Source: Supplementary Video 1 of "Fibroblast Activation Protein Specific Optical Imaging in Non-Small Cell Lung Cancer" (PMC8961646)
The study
The authors design peptide probes for fibroblast activation protein (FAP), a protease found on activated fibroblasts, and test them on enzymes, cells and fresh or frozen human non-small cell lung cancer tissue ex vivo.

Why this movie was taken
It images a small fragment (about 4 mm3) of resected tumour, apparently patient sample CR126, through an optical fibre placed at its surface, in connection with adding the probe FAP3 (5 µM). FAP3 carries the green dye FAM and a quencher, Methyl Red, joined by a peptide meant to be cut by FAP. Tissue also has its own autofluorescence. Excitation 488 nm, detection 498–570 nm. Left: fluorescence intensity (colour bar 0–270, dark green to yellow to white). Right: fluorescence lifetime (FLIM; bar 1.7–3.5, presumably ns, blue short to red long). The rounded, scalloped outline is the fibre's field of view, about 400 µm across. An intensity threshold was applied in the analysis. Acquired at about 3 frames per second; no clock or scale bar is printed, and the moment of probe addition is not marked.

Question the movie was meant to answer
Do fluorescence intensity and lifetime at the tumour surface change over the recording, and if so when and where?

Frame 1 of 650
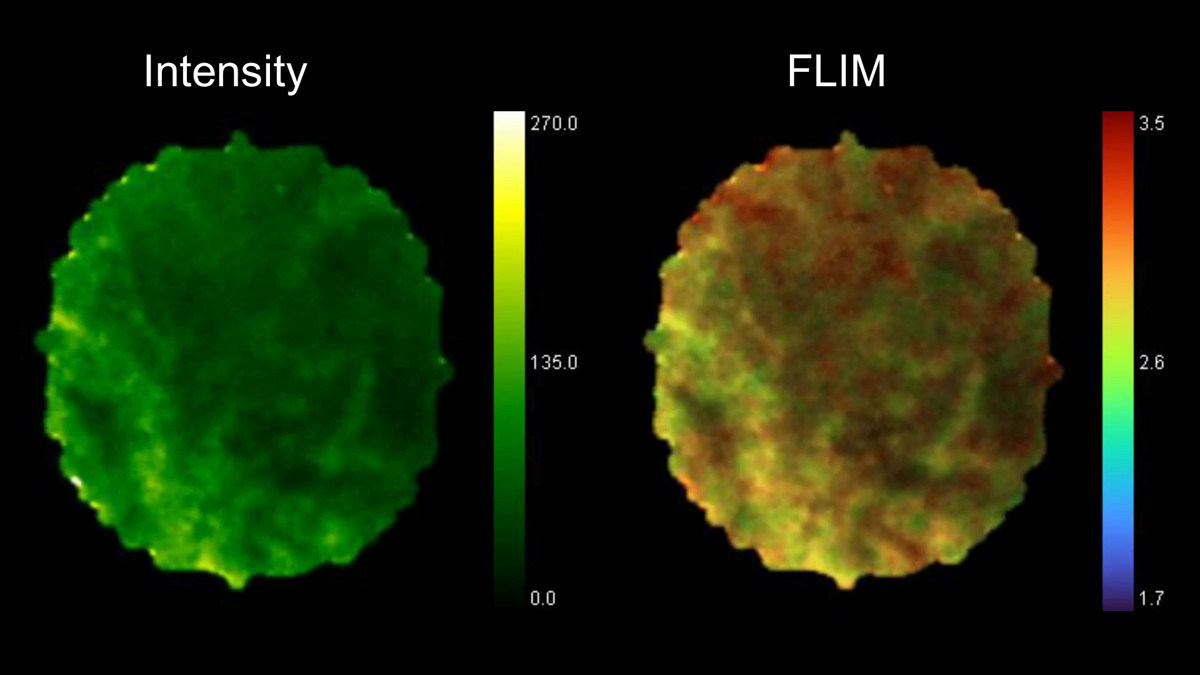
Resected lung tumour is a mixture of cancer cells and stroma, in which activated fibroblasts lay down and remodel collagen-rich matrix. In other work, many of these fibroblasts carry FAP on their surface, a serine protease that cuts after proline and helps remodel matrix [PMC8114891]. FAP3 is designed to exploit that cut: while the peptide is intact, Methyl Red sits close enough to quench FAM; cleavage should separate them, raising emission and shifting lifetime toward that of free FAM, roughly 4 ns in other settings. Lifetime helps because it depends less than brightness on how much dye or tissue lies under the fibre.

The tissue already emits unevenly before any change can be judged. Most of the surface is dim, while one flank holds brighter, patchy and streaky material and a faint curved strand crosses the darker area. The brighter material has lifetimes near 2.7–2.9. Dim areas are only slightly longer, mostly 2.8–3.0, and less certain because signal there is weak. This pattern is probably autofluorescence. Elastic fibres in lung glow under 488 nm light whereas tumour cells hardly do [PMC6558449], so elastin- or collagen-rich matrix is a plausible source; no label identifies fibroblasts or FAP. Because probe addition is unmarked, one frame cannot exclude some FAP3 already being present.

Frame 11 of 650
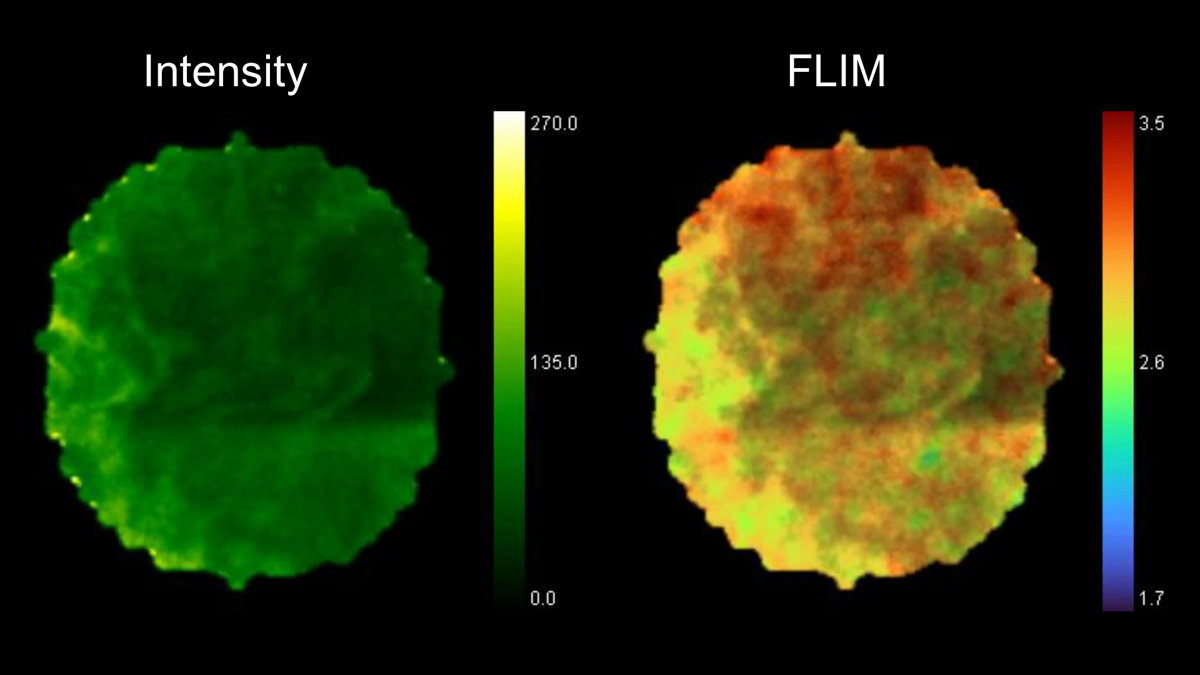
The contact between tumour and fibre is changing abruptly, rather than the tissue's chemistry. Each image is held for ten frames, so this is the very next one, about 0.3 s later if three were taken per second. Matrix in the upper part has stayed within some 2–7 µm of its place, and the curved strand bows into wavy bands. At a straight boundary across the field the mottled, streaky matrix below then gives way to smoother signal, brighter than the dark zone above but without the former bright patch. Tissue has no reason to form so straight an edge; it fits a sudden slip or lift-off while the image was being scanned line by line. Liquid entering the gap, perhaps with FAP3, could cause this, but nothing here identifies it.

Lifetime below the boundary hardly changes although the tissue there has been replaced, so each value probably blends several neighbouring images and cannot report this event. A small spot near 2.5 has no bright counterpart in this image and cannot be assigned to newly exposed tissue. Overall emission rises by only about 2%, so the brighter lifetime panel is display scaling. FAP cleavage should build up gradually around enzyme-bearing stroma, so this abrupt change is poor evidence for it.

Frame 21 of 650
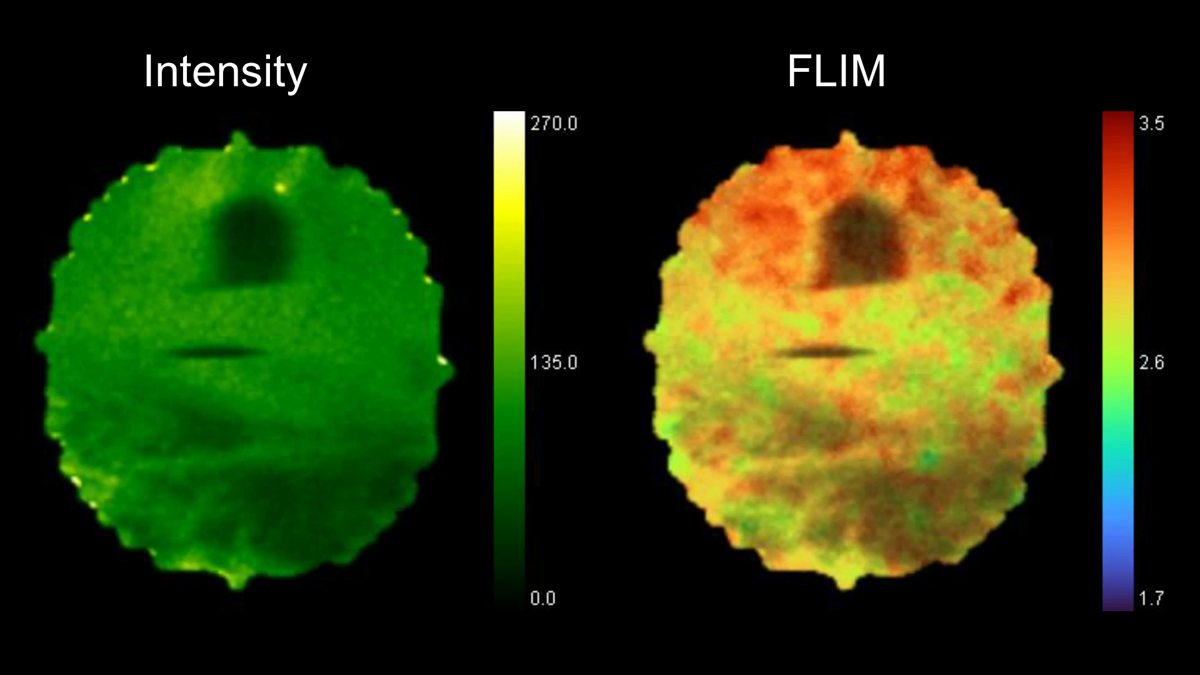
Fluid has probably flowed between the fibre and the tumour, possibly the FAP3 solution, though nothing marks its addition. In the next image, about 0.3 s later, the upper half loses its matrix bands and becomes smooth and 1.5–2 times as bright, while streaky tissue-like signal remains only lower down. A dark dome cut off flat and a thin dark sliver fit bubbles or other non-fluorescent objects passing during the line-by-line scan.

If this is FAP3, its even glow suggests incompletely quenched or already free dye in solution; stroma cutting the probe would more likely brighten it locally and gradually. Lifetime cannot say which. The lifetime values show no trace of the dome, the sliver or the new glow and are almost those of the previous image, as expected if they blend neighbouring images, so the liquid's own lifetime cannot be read here.

The spot near 2.5 also stays in place while the scene changes, but the same blending would hold it there, so its source in fibre or tissue is undecided.

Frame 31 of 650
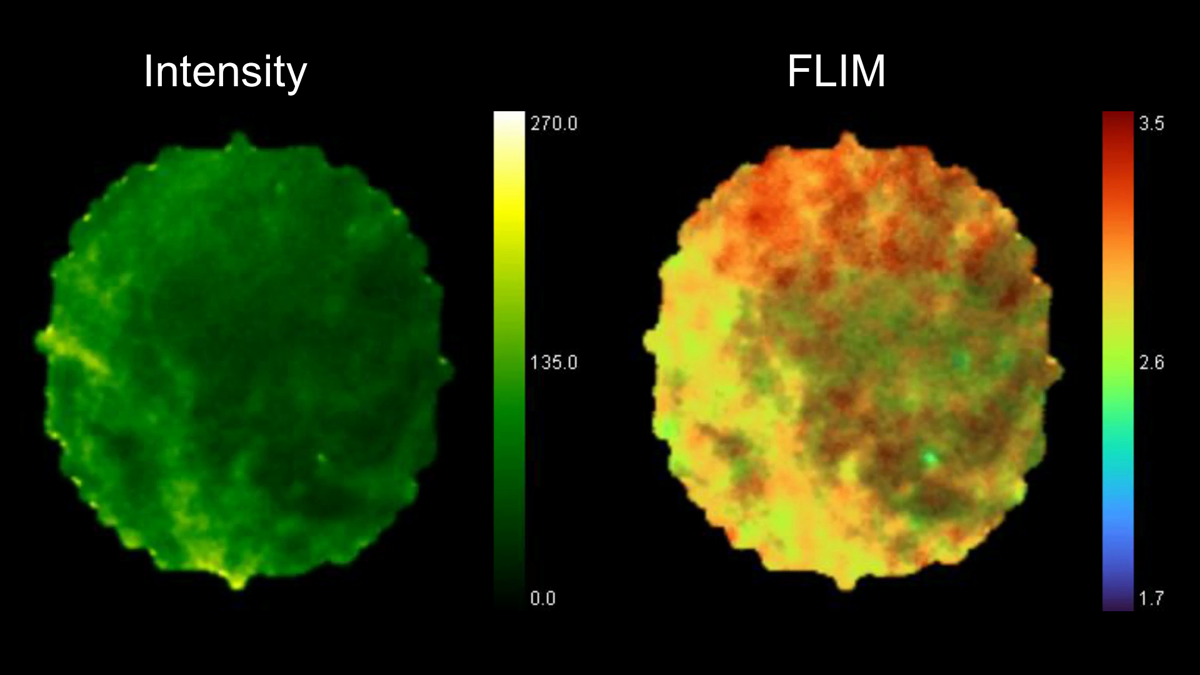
Tumour surface has probably come back against the fibre, squeezing out or washing away the fluid seen one image (about 0.3 s) ago. The smooth glow and the dark, bubble-like shapes are gone. The patchy flank matrix seen at the start returns in recognisable form but displaced by some 40 µm, so the tissue has slid as well as lifted and settled. The bright patches have lifetimes near 2.7–2.9, so autofluorescence from collagen or elastin still explains them without cleaved FAP3.

Peptide cleavage is irreversible, so freed FAM should accumulate unless it diffuses or washes away. A glow that goes this fast therefore fits displaced liquid better than FAP activity, although it does not show whether that liquid held probe.

The longer lifetimes across the upper third end at nearly the same straight level as before, while brightness runs on smoothly across it. Because lifetime blends several images, this step is probably left over from a scan in which the scene changed partway, rather than a property of the tissue now under the fibre. A tiny bright point now sits exactly at the short-lifetime spot, so that spot marks a real small emitter, in the tissue or stuck to the fibre.

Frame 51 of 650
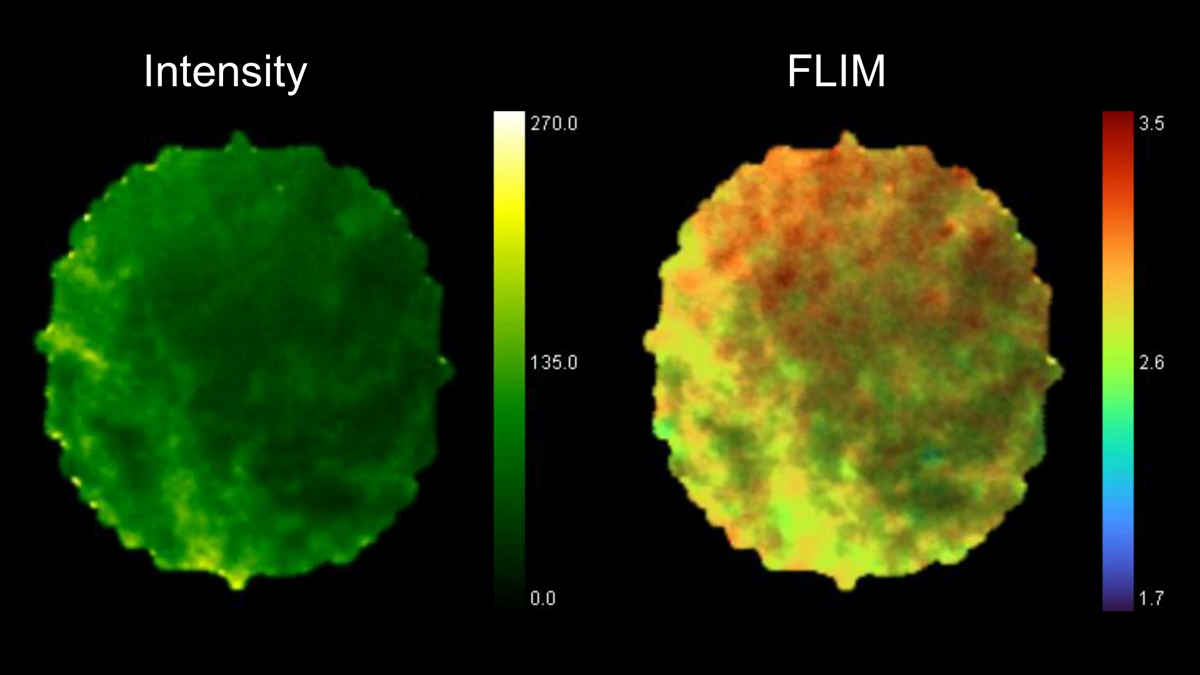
The tumour surface is now resting against the fibre, creeping only a few micrometres over two images, or about 0.7 s. The bright patches along the flank and lower edge, the faint strand beside them and the dim centre keep their arrangement, and brightness stays within about 2%. No fluid has washed in and no freed FAM is building up around the presumed stroma, although so short a pause is a weak test of an enzyme reaction.

Only lifetime moves, and it moves the wrong way for FAP activity, assuming release from the quencher lengthens it. The upper third falls from about 3.0 to 2.95 and the lower tissue from about 2.84 to 2.71, while intensity in both barely changes. Tissue that has not altered should not shift its lifetime this fast. Since each value blends neighbouring images, both falls probably reflect other images entering and leaving that blend. The matrix itself need not have changed.

The short-lifetime spot keeps its position in the blended map but its bright point is gone, so the small emitter was visible in only one image. Its origin stays open. This quiet view cannot show whether FAP3 is present.

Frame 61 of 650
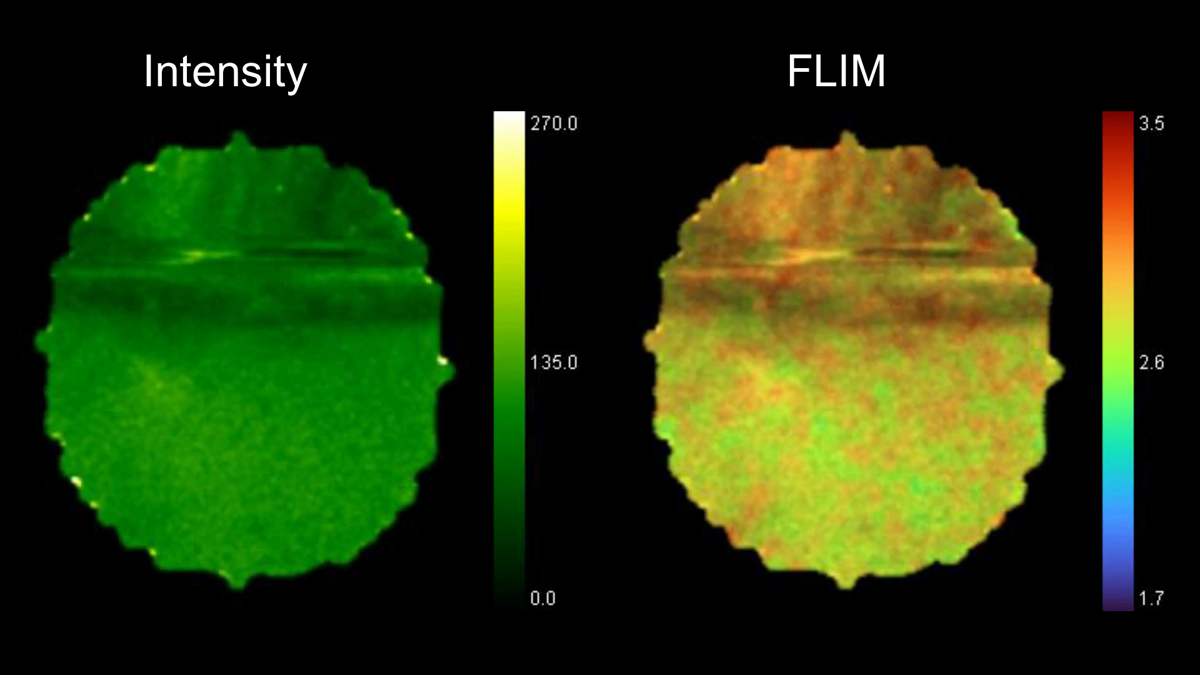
The tumour surface has probably slid and lifted off the fibre again, letting fluorescent fluid fill the gap. Matrix in the upper third is smeared into vertical streaks and then flat bands, as expected if tissue moved during the line-by-line scan. Below a dim strip, the presumed matrix along the flank and lower edge has given way to an almost even glow with one faint, diffuse patch.

Tissue drifting out of focus could also blur its autofluorescence into an even haze. However, the formerly dim centre is now nearly twice as bright, and much of the lower field has brightened with it, so added fluorescence is more likely. Dissolved FAP3, not fully quenched, is a plausible source, but probe is still unproven.

The blended lifetime under the glow is about 2.7–2.8, lower than the tissue gave a few images ago, so the liquid's own value is probably shorter still. That is what partly quenched FAM would give and is far from free FAM. Its sudden, even spread also argues against local FAP cleavage. The short-lifetime spot vanishes just as the one image that held its bright point would drop out of the blend, so its loss says nothing about the fluid masking it.

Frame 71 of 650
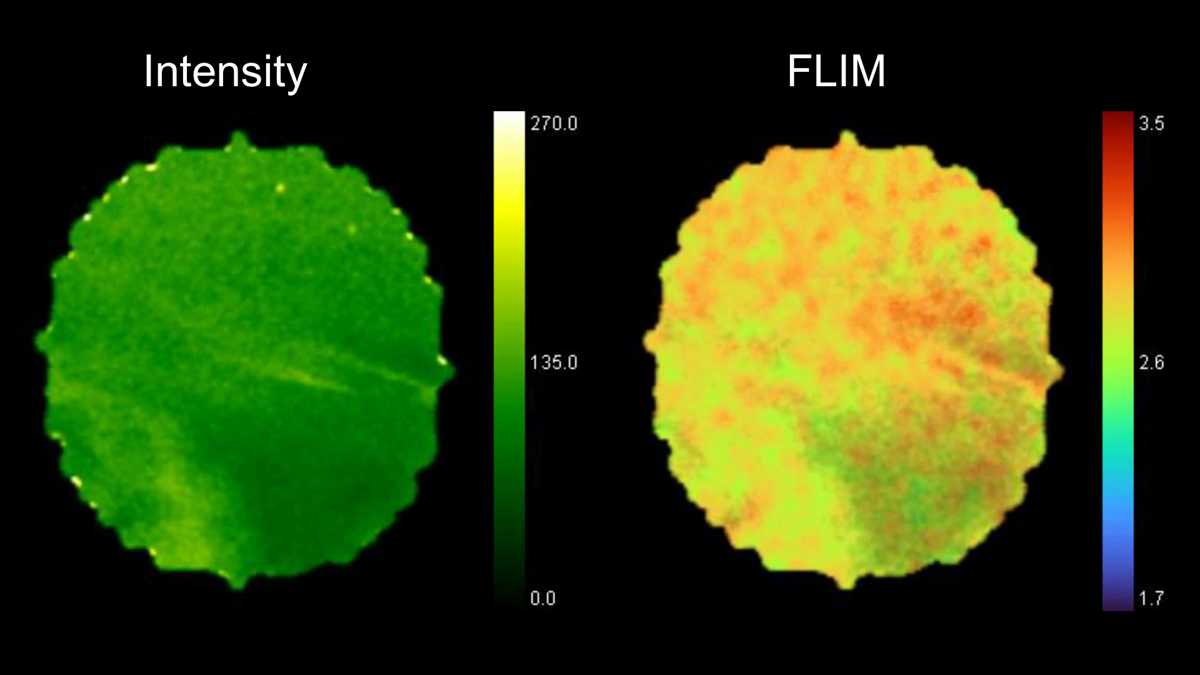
The tumour surface has probably settled back against part of the fibre, leaving fluorescent fluid over the rest. In the next image, about 0.3 s later, patchy matrix returns along the lower flank beside a dim area, and fine slanting strands, probably collagen or elastin, emerge near the centre. Beyond them, the upper field stays smooth and is about half as bright again as before. The glow now fades along an oblique, tissue-like margin rather than a straight scan edge, so a wedge of liquid beside tilted tissue fits well; out-of-focus autofluorescence could add haze. The liquid may contain FAP3.

If FAP were freeing FAM at the stroma, the matrix should brighten locally and lengthen in lifetime. It does not stand out as longer: the lower tissue reads about 2.7 and the smooth glow about 2.8. Both values blend neighbouring images, so they cannot separate liquid from tissue cleanly.

The straight lifetime step has faded, as expected once the earlier images that produced it leave the blend. It therefore need not reflect either the tissue or weak emission.

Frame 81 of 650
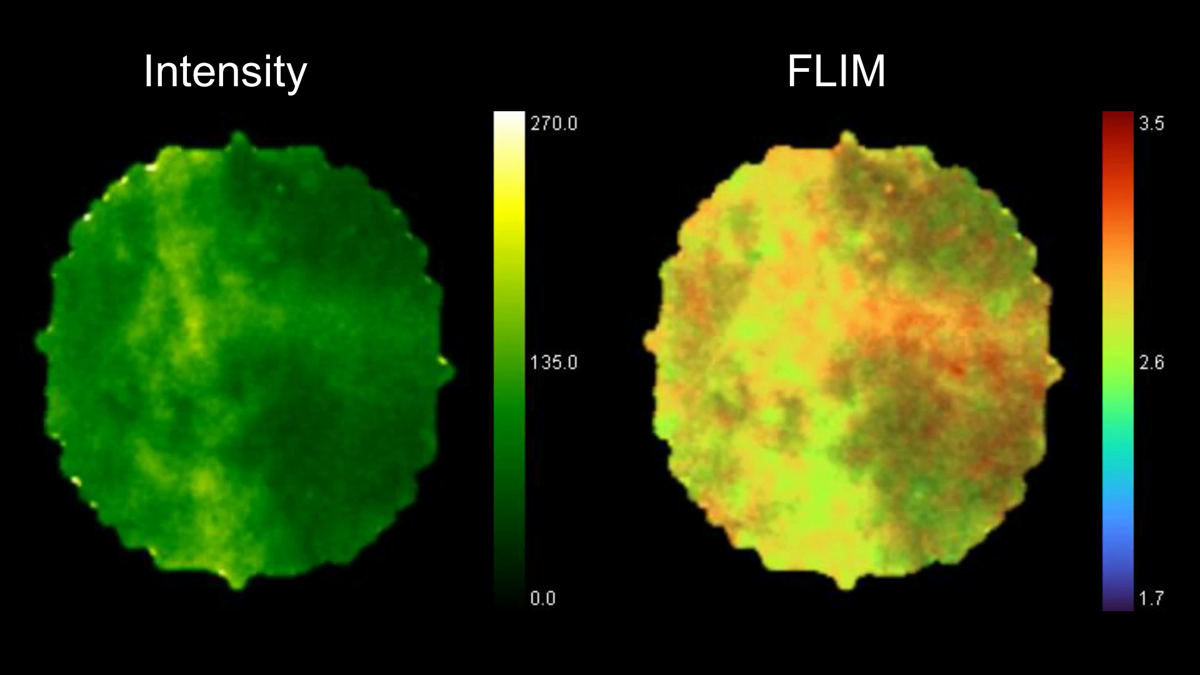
Tumour tissue has probably closed the rest of the gap and pushed the liquid away. In the next image, about 0.3 s later, the smooth upper glow gives way to a patchy, branching band continuous with the flank matrix, while the tissue beside it falls to roughly half the glow's brightness. The slanting strands are gone, so the surface has probably slid as well as settled.

The band outshines the glow it replaces, which is where FAP-bearing stroma might be expected to free FAM. However, its lifetime is still about 2.7–2.9, as in the presumed matrix before, and the neighbouring loss of signal fits a changed view better. Collagen or elastin autofluorescence remains sufficient, though probe held in the tissue is possible.

The longer-lifetime patch beside the band stays almost exactly in place although the scene changed. Blending of neighbouring images would hold it there, so it need be fixed neither to the fibre nor to unmoved tissue.

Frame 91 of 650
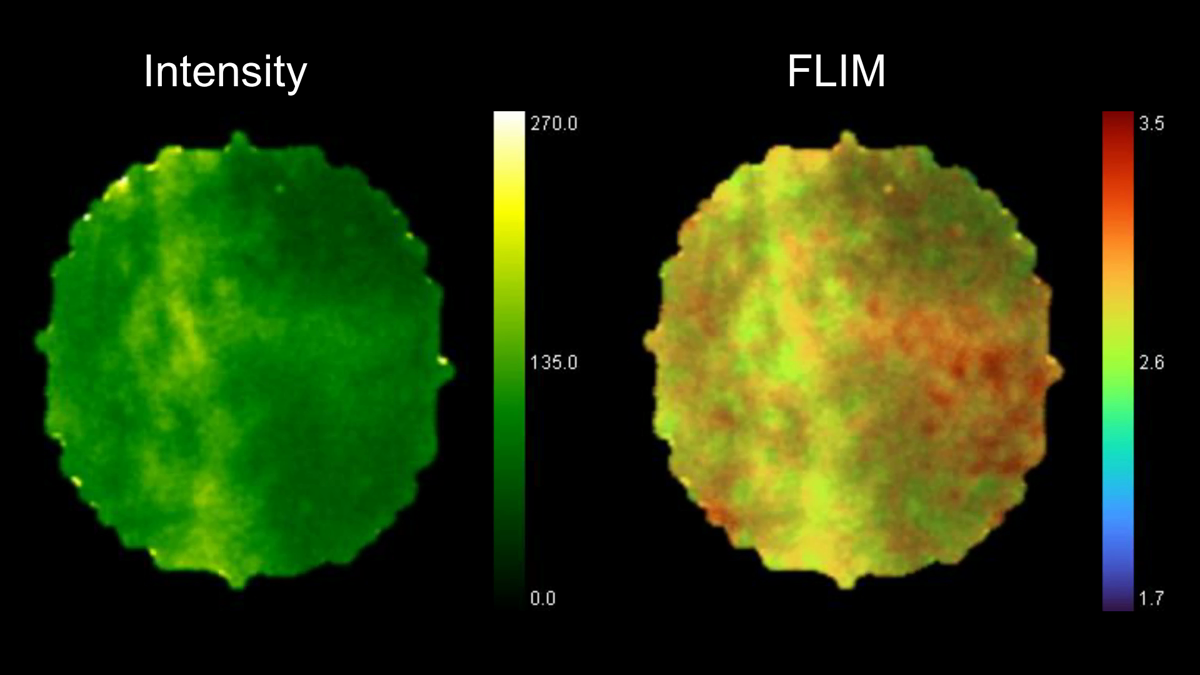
The tumour surface settles against the fibre, shifting by only about 8 µm in this one image step (about 0.3 s), too short a time to test for build-up of freed FAM. The branching band keeps its shape and nearly the same peak brightness, with softer margins where it meets the dim tissue. Its lifetime stays near 2.7–2.8, which collagen or elastin autofluorescence still explains.

The dimmer tissue does brighten in places: the lower part of the dim flank gains about a fifth and the lower band about 15%, while the rest changes little. Soft edges together with raised dim areas fit a thin film of fluid, or slight loss of contact that adds haze, better than dye released at the matrix.

Lifetime in the lower dim flank goes from about 2.8 to 2.9 alongside this brightening, as added dye could produce. The tissue has just been moving, however, and each lifetime value blends several images, so the match is weak evidence. The overall darkening of the lifetime panel is display scaling, since measured emission rose.

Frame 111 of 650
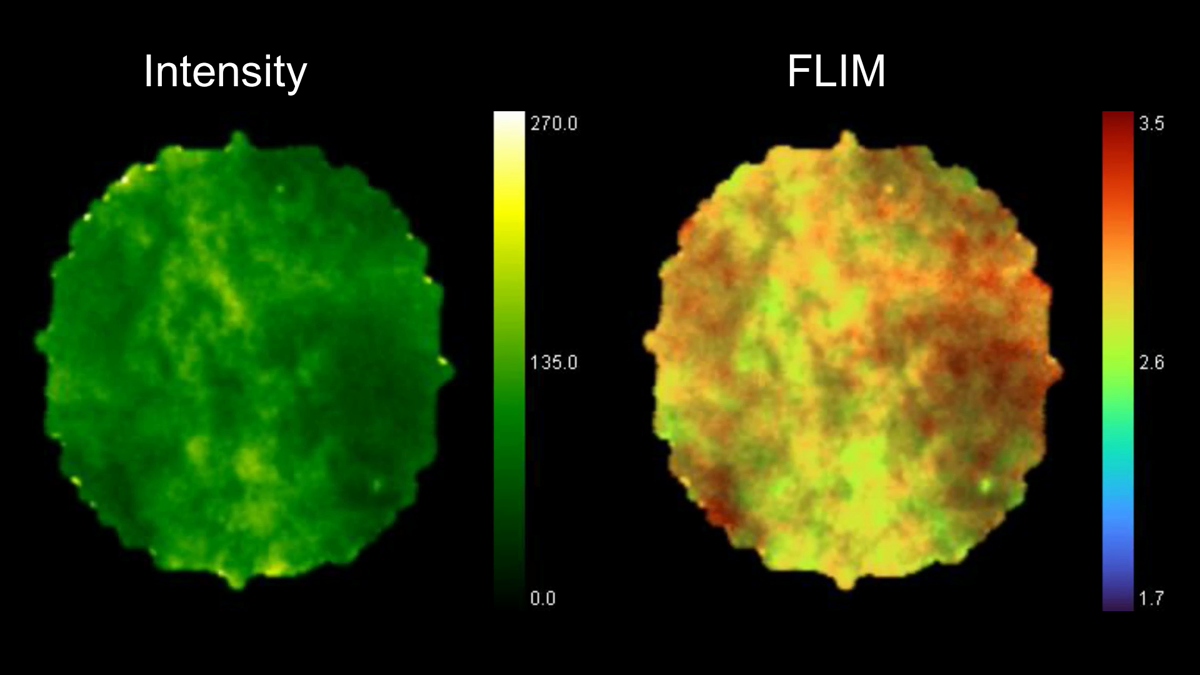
The tumour surface is deforming as it slides against the fibre, and its matrix shows no sign of FAP freeing dye. It moves in both of the image steps here (about 0.7 s in all). First the lower tissue swings some 35–40 µm toward the dim flank and breaks into finer patches while the upper band drops back by 15–20 µm. Then the upper and central tissue move about 40–50 µm the other way along the fibre and toward the dim flank, while the lower patches move only 10–20 µm. Parts of one sheet moving by different amounts, and at first in different directions, fit soft tissue shearing, although movement during the scan could contribute.

The cross-strand joining the band also shifts, and the long-lifetime streak beside it appears to follow. Part of the long-lifetime signal may therefore belong to tissue, though the blended lifetime map blurs the match. The dim flank reads longer, from about 2.9 to 3.0, without brightening, so a changed view remains likelier than released FAM. The band stays near 2.7–2.9 and is no brighter.

A tiny bright point appears in the lower dim flank, some 60 µm from where the early short-lifetime spot lay, so it cannot be the same fixed fibre spot.

